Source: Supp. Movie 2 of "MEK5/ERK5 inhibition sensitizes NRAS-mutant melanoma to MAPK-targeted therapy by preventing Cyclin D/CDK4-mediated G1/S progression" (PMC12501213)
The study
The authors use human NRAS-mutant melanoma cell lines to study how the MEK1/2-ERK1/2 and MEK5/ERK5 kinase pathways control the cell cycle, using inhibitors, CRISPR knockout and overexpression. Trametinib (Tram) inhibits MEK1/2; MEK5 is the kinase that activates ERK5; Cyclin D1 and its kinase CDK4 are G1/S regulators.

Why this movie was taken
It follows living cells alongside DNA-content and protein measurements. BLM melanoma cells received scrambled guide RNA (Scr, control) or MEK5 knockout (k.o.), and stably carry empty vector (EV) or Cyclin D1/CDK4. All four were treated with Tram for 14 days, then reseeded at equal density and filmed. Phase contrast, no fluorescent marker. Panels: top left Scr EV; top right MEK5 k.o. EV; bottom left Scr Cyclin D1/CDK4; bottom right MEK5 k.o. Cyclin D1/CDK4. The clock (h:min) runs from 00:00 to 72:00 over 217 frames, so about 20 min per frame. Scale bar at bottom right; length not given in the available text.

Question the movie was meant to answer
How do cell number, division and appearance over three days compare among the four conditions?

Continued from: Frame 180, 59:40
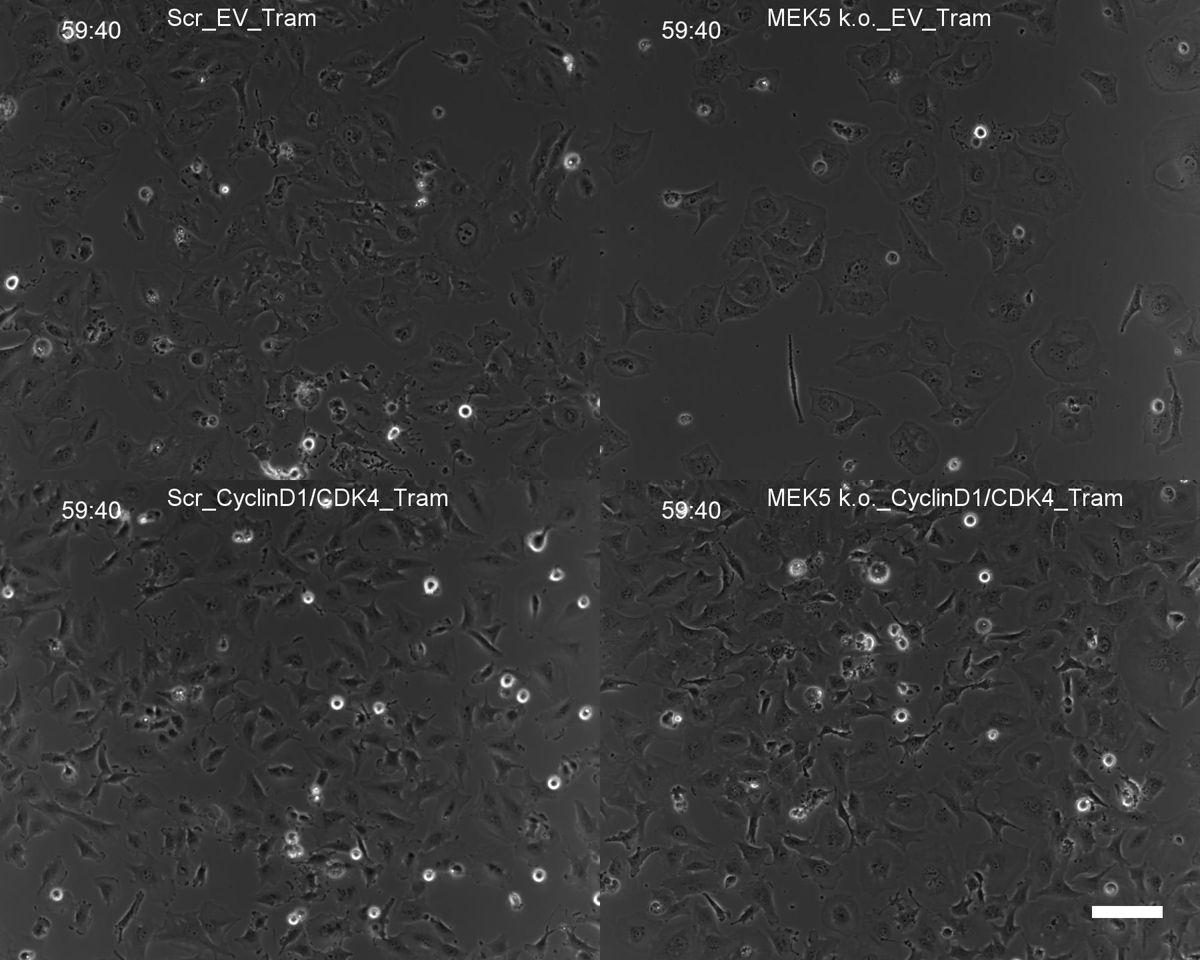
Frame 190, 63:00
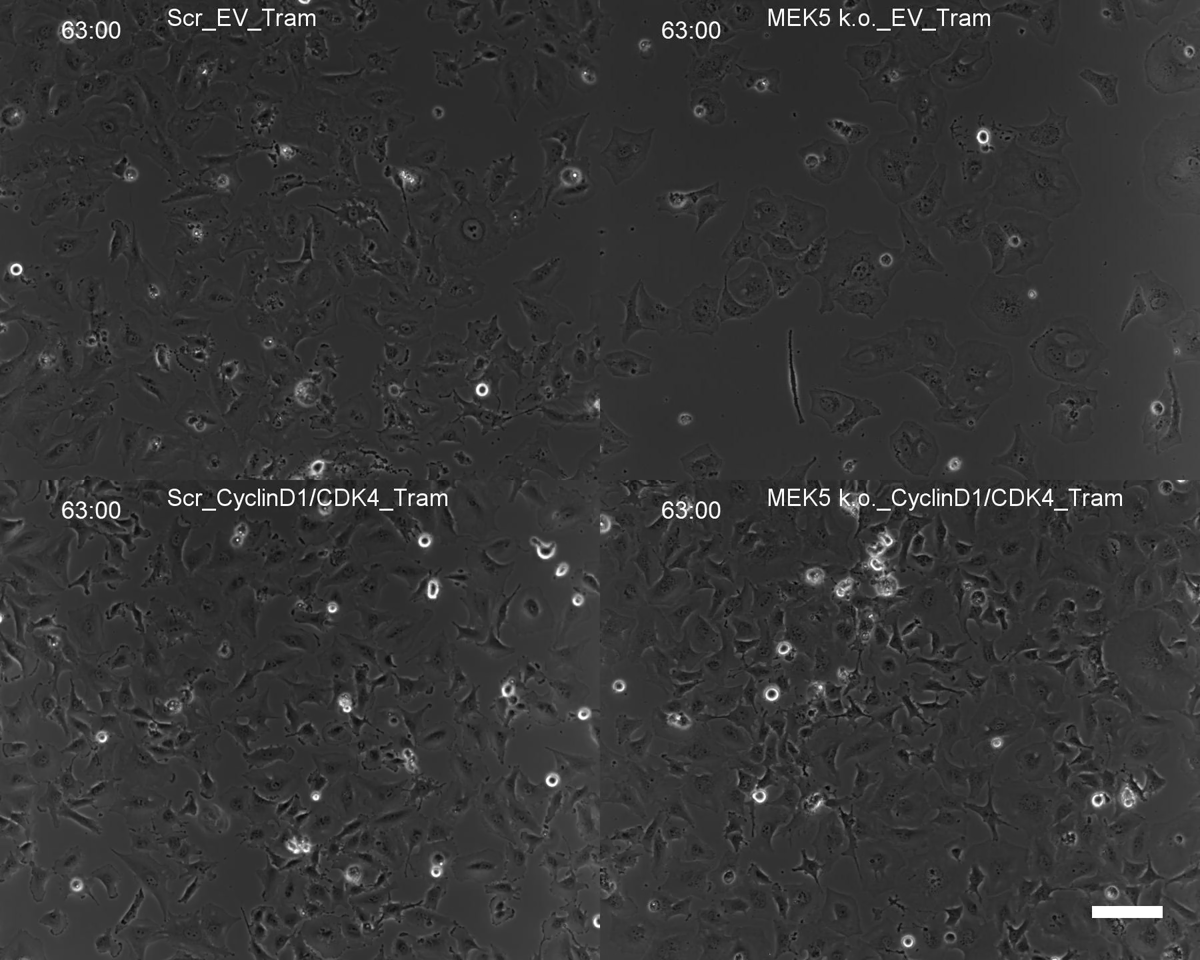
The MEK5-knockout cells with Cyclin D1/CDK4 now give some of their clearest fast divisions. One sphere at 60:20 is a doublet by 60:40 and has flattened by 61:20; another, round at 61:20, is paired by 62:00 and dim by 62:20. Once these cells enter mitosis, spindle assembly, cytokinesis and re-adhesion can therefore run promptly without MEK5 and under trametinib, supporting a main block upstream, probably at G1/S. The two large granular bodies persist. Small cells round on and beside one of them from 61:00, making a transient stack that is unwinding into ragged cells by 63:00, while the large body beneath stays much the same; it is probably a dead or dying giant cell.

Scrambled Cyclin D1/CDK4 cells finish much of their wave. A row of spheres at 60:20 largely subsides by 62:00, and a later sphere pairs by 62:00 and dims, although a few bodies remain lobed.

Scrambled empty-vector rounding falls again, after one sphere becomes an elongated pair at 61:20 and loses brightness by 62:00, consistent with leaky division. Knockout empty-vector cells stay sparse and broad; the cell that rounded at 57:00 merely becomes oval, still without daughters after six hours.

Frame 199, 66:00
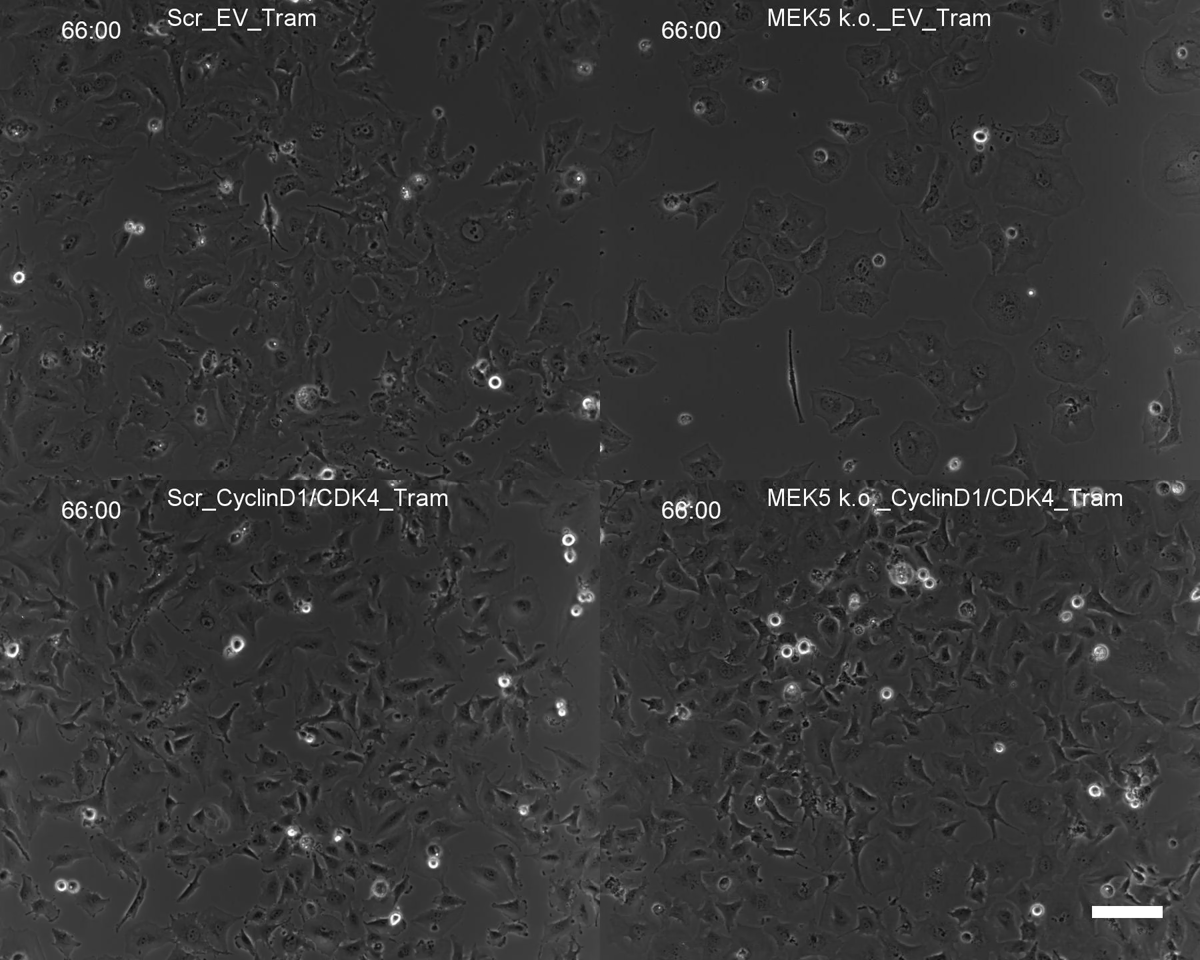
The scrambled empty-vector cells now complete further divisions, so their arrest under trametinib is still leaky late in the third day. A cell that has rounded beside a long-lived sphere by 64:00 constricts by 64:40 and loses most of its brightness by 65:20, while the sphere itself never divides. Elsewhere a sphere present at 65:00 is a clean doublet at 66:00. MEK5-knockout empty-vector cells do nothing comparable: their round bodies persist and their broad neighbours hold position, consistent with MEK5 supporting this residual cycling.

Added Cyclin D1/CDK4 keeps both genotypes cycling. In the knockout, an isolated sphere at 63:20 is paired by 64:00 and flattened by 64:40, and new spheres gather at nearby sites by 66:00. A large refractile body stays granular, so failed exit persists. Scrambled Cyclin D1/CDK4 cells round in a burst around 64:40 that partly subsides by 66:00; one sphere constricts from 65:00 into a doublet. Several others stay round for over an hour, their outcome open.

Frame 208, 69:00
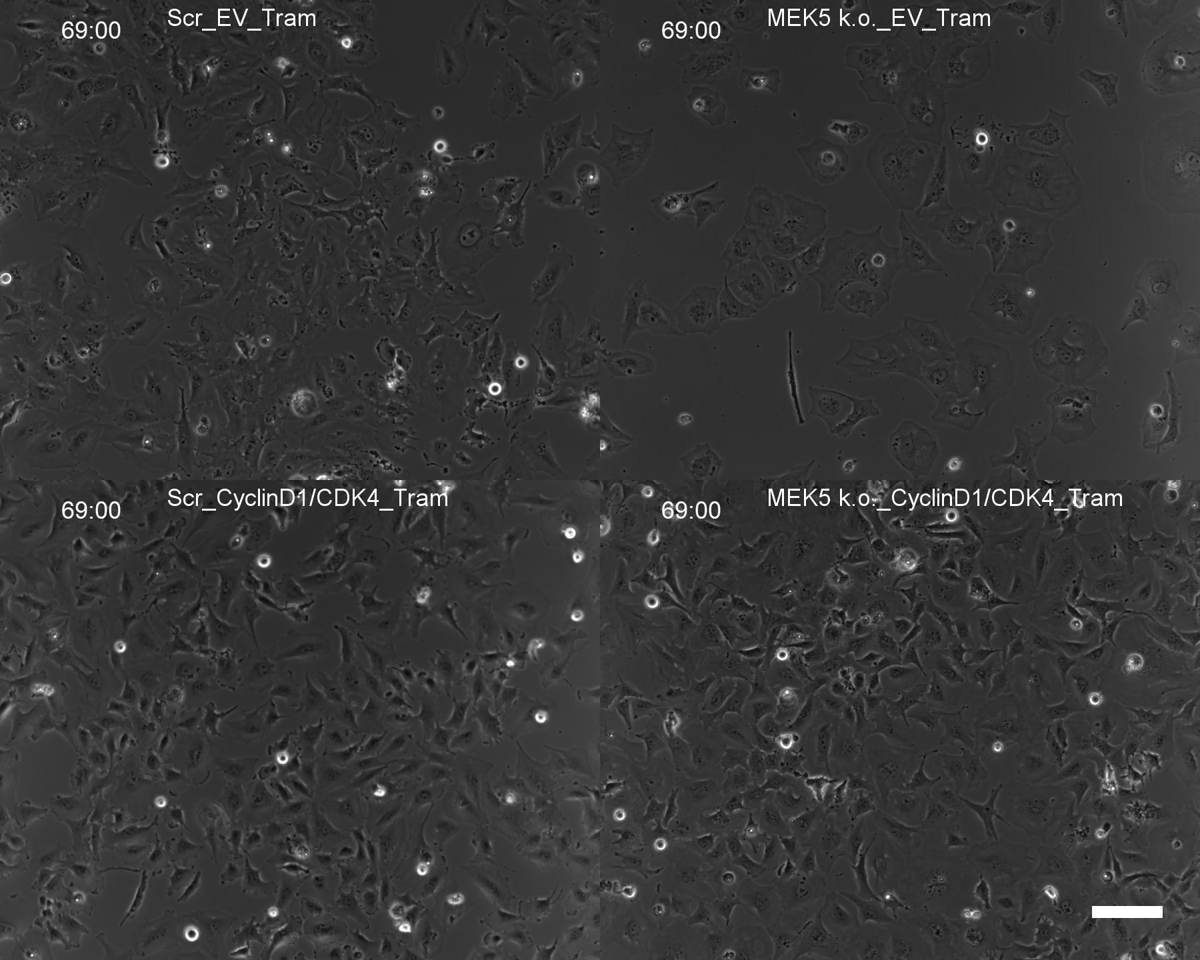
The scrambled Cyclin D1/CDK4 cells still complete mitosis quickly under trametinib. One rounds by 67:20, constricts by 68:00 and is no longer bright by 68:40; another, round by 68:00, is constricted at 69:00. Exit is not uniform: several spheres at the sparse side of the culture stay refractile for the full three hours, suggesting mitotic delay or loosely attached, dying cells.

Scrambled empty-vector daughters from the 66:00 doublet lose brightness by 66:40, supporting productive division there. Another cell rounds by 66:40, elongates by 67:20 and flattens by 68:00, so residual cycling persists.

In the knockout with Cyclin D1/CDK4, much of the rounded cluster subsides and a separate sphere from 67:20 splays by 68:00, consistent with mitotic exit. The large granular body persists, and ragged, granular cells near the culture's edge may be dying. Knockout empty-vector cells remain broad and sparse, with no daughter pairs, so MEK5 loss plus trametinib still holds them near complete arrest.

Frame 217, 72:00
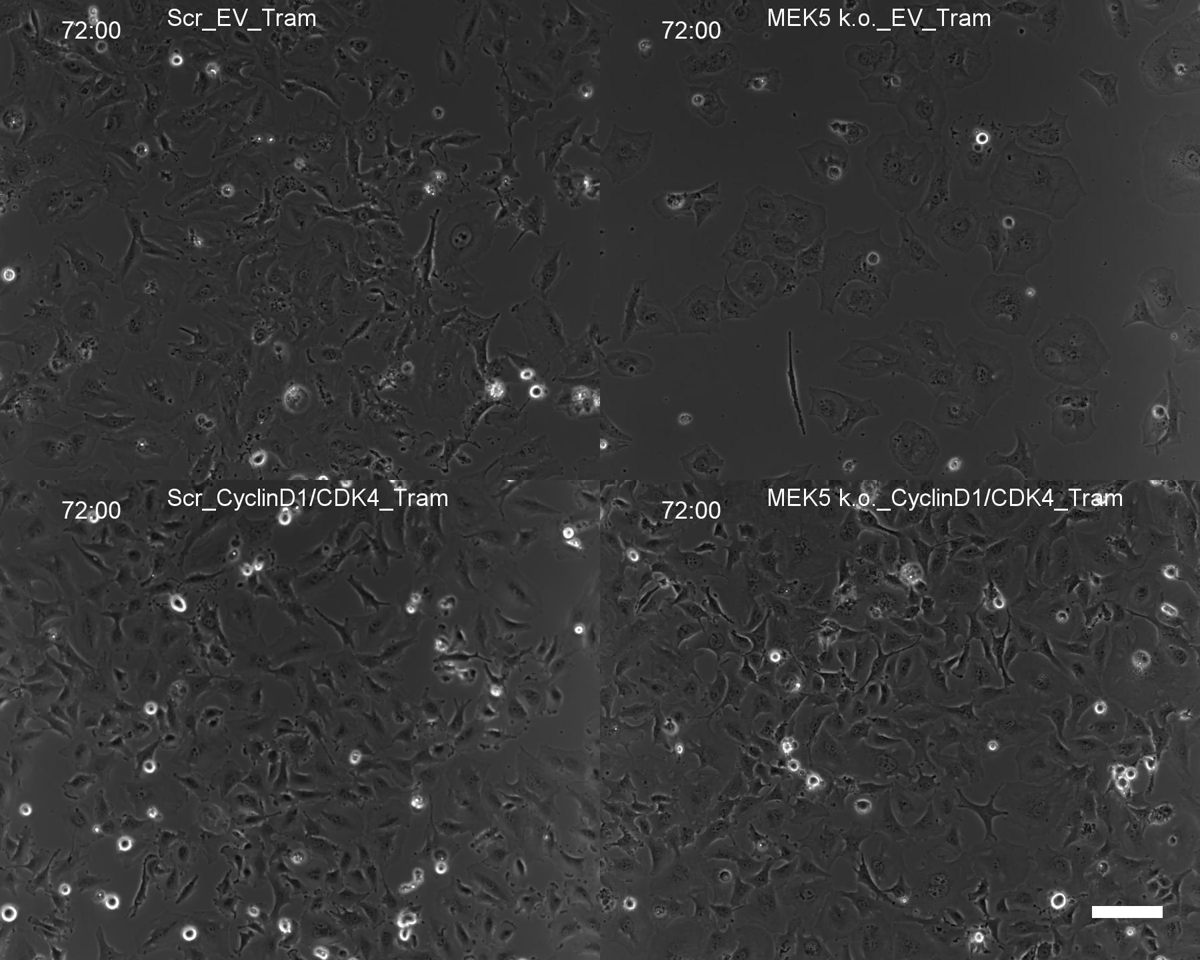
The scrambled Cyclin D1/CDK4 cells finish with another mitotic wave. Several neighbours near the sparse side are round at 71:00–71:20, and by 72:00 most have lost their brightness, leaving small ragged cells where they stood, as expected of re-adhering daughters. A separate sphere from 71:00 looks paired by 72:00. A few outlying spheres stay refractile.

In the knockout with Cyclin D1/CDK4, ragged cells beside the central rounded cluster flatten while new spheres form, so raggedness there was part of re-spreading. At the culture's edge several cells newly round by 72:00 beside coarse, granular cells that do not change and may be dying.

A scrambled empty-vector cell rounds by 70:40, elongates by 71:20 and is no longer bright by 72:00, fitting leaky division. Knockout empty-vector cells stay broad, sparse and without daughter pairs. The few that rounded during the three days never divided. MEK5 loss plus trametinib thus gives near-complete arrest without mass death, and Cyclin D1/CDK4 relieves it. This places the main block probably at G1/S, though DNA content must confirm that, and a senescence-like state would need markers.

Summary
NRAS-mutant melanoma cells normally use MEK1/2-ERK1/2 to raise Cyclin D1, and CDK4 then phosphorylates RB to open G1/S. In other work, trametinib triggers compensatory MEK5-ERK5 activity in these cells, and BLM has little before treatment (PMC13068529). All four cultures began sparse and mostly finished spreading by about 03:00. Scrambled empty-vector cells divided leakily from the first hours (04:20–05:40, 19:40–21:00, 65:20–66:40) and grew fairly dense by 72:00. MEK5-knockout empty-vector cells instead became broad and flat and mostly held their positions; the few that rounded (24:40, 32:00, 57:00) stayed round and gave no daughters. With Cyclin D1/CDK4, both genotypes kept rounding, splitting and re-spreading within about one to two hours (knockout 10:20–12:40 and 60:20–62:20, scrambled 42:40–44:20). Some very large cells stalled or broke down. The simplest model is that MEK5 loss closes the residual route to CDK4 activity and added Cyclin D1/CDK4 bypasses it, although RB phosphorylation and cell-cycle phase are not visible here.

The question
The movie answers the comparison clearly for the large differences and partly for mechanism. Between 03:00 and 72:00 the cell-covered area rose from about 0.34 to 0.87 of the field in scrambled empty-vector cells, 0.27 to 0.43 in the knockout, 0.29 to 0.92 in scrambled Cyclin D1/CDK4 and 0.40 to 0.97 in the knockout with Cyclin D1/CDK4. The small knockout rise fits spreading rather than growth. Brief roundings that elongated or paired, most of them divisions when inspected, numbered about 90, none, 175 and 170 respectively. So Cyclin D1/CDK4 rescues the knockout from near zero and also roughly doubles division in scrambled cells; these are approximate counts from one field each. There is no untreated panel, but in the paper's companion movie untreated BLM nearly fill their field in 72 hours, so trametinib still restrains the scrambled cells. A later paper describes MEK5-knockout BLM as single-cell clones (PMC13068529), so clonal differences could contribute. The available text does not say whether trametinib remained during filming. Senescence and G1 arrest need separate assays.

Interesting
1. Some broad cells with oversized or multiple nuclei round up and then fail: two in the knockout with Cyclin D1/CDK4 (13:40–28:40, 25:20–46:40) and one in scrambled Cyclin D1/CDK4 (24:00–30:00). A scrambled empty-vector cell also stayed round for twelve hours before breaking down (16:20–31:20). Polyploidy or replication stress after long arrest could cause this. Confidence is good that exit is abnormal, low on cause. Test with H2B and FUCCI imaging, γH2AX and a caspase reporter.

2. Rescue and escape look uneven: very broad cells persist among smaller ones in scrambled empty-vector and knockout Cyclin D1/CDK4 cultures (59:40, 72:00). A cycling subset may outgrow permanently arrested cells, or transgene dose may vary. Confidence is moderate for the mixture. Test by lineage tracking with single-cell Cyclin D1, phospho-RB and senescence staining.

3. Two broad knockout empty-vector cells round in a mitosis-like way and never divide: one is a sphere from 32:00 to 40:00, then turns ragged; the other stays round from 57:00 to the end. They may be rare escapees held in mitosis, or cells detaching to die. Other round bodies simply sit on flat cells and fade. Confidence is good that none divides, low on which fate. Test with a chromatin reporter, phospho-histone H3 and a viability dye.

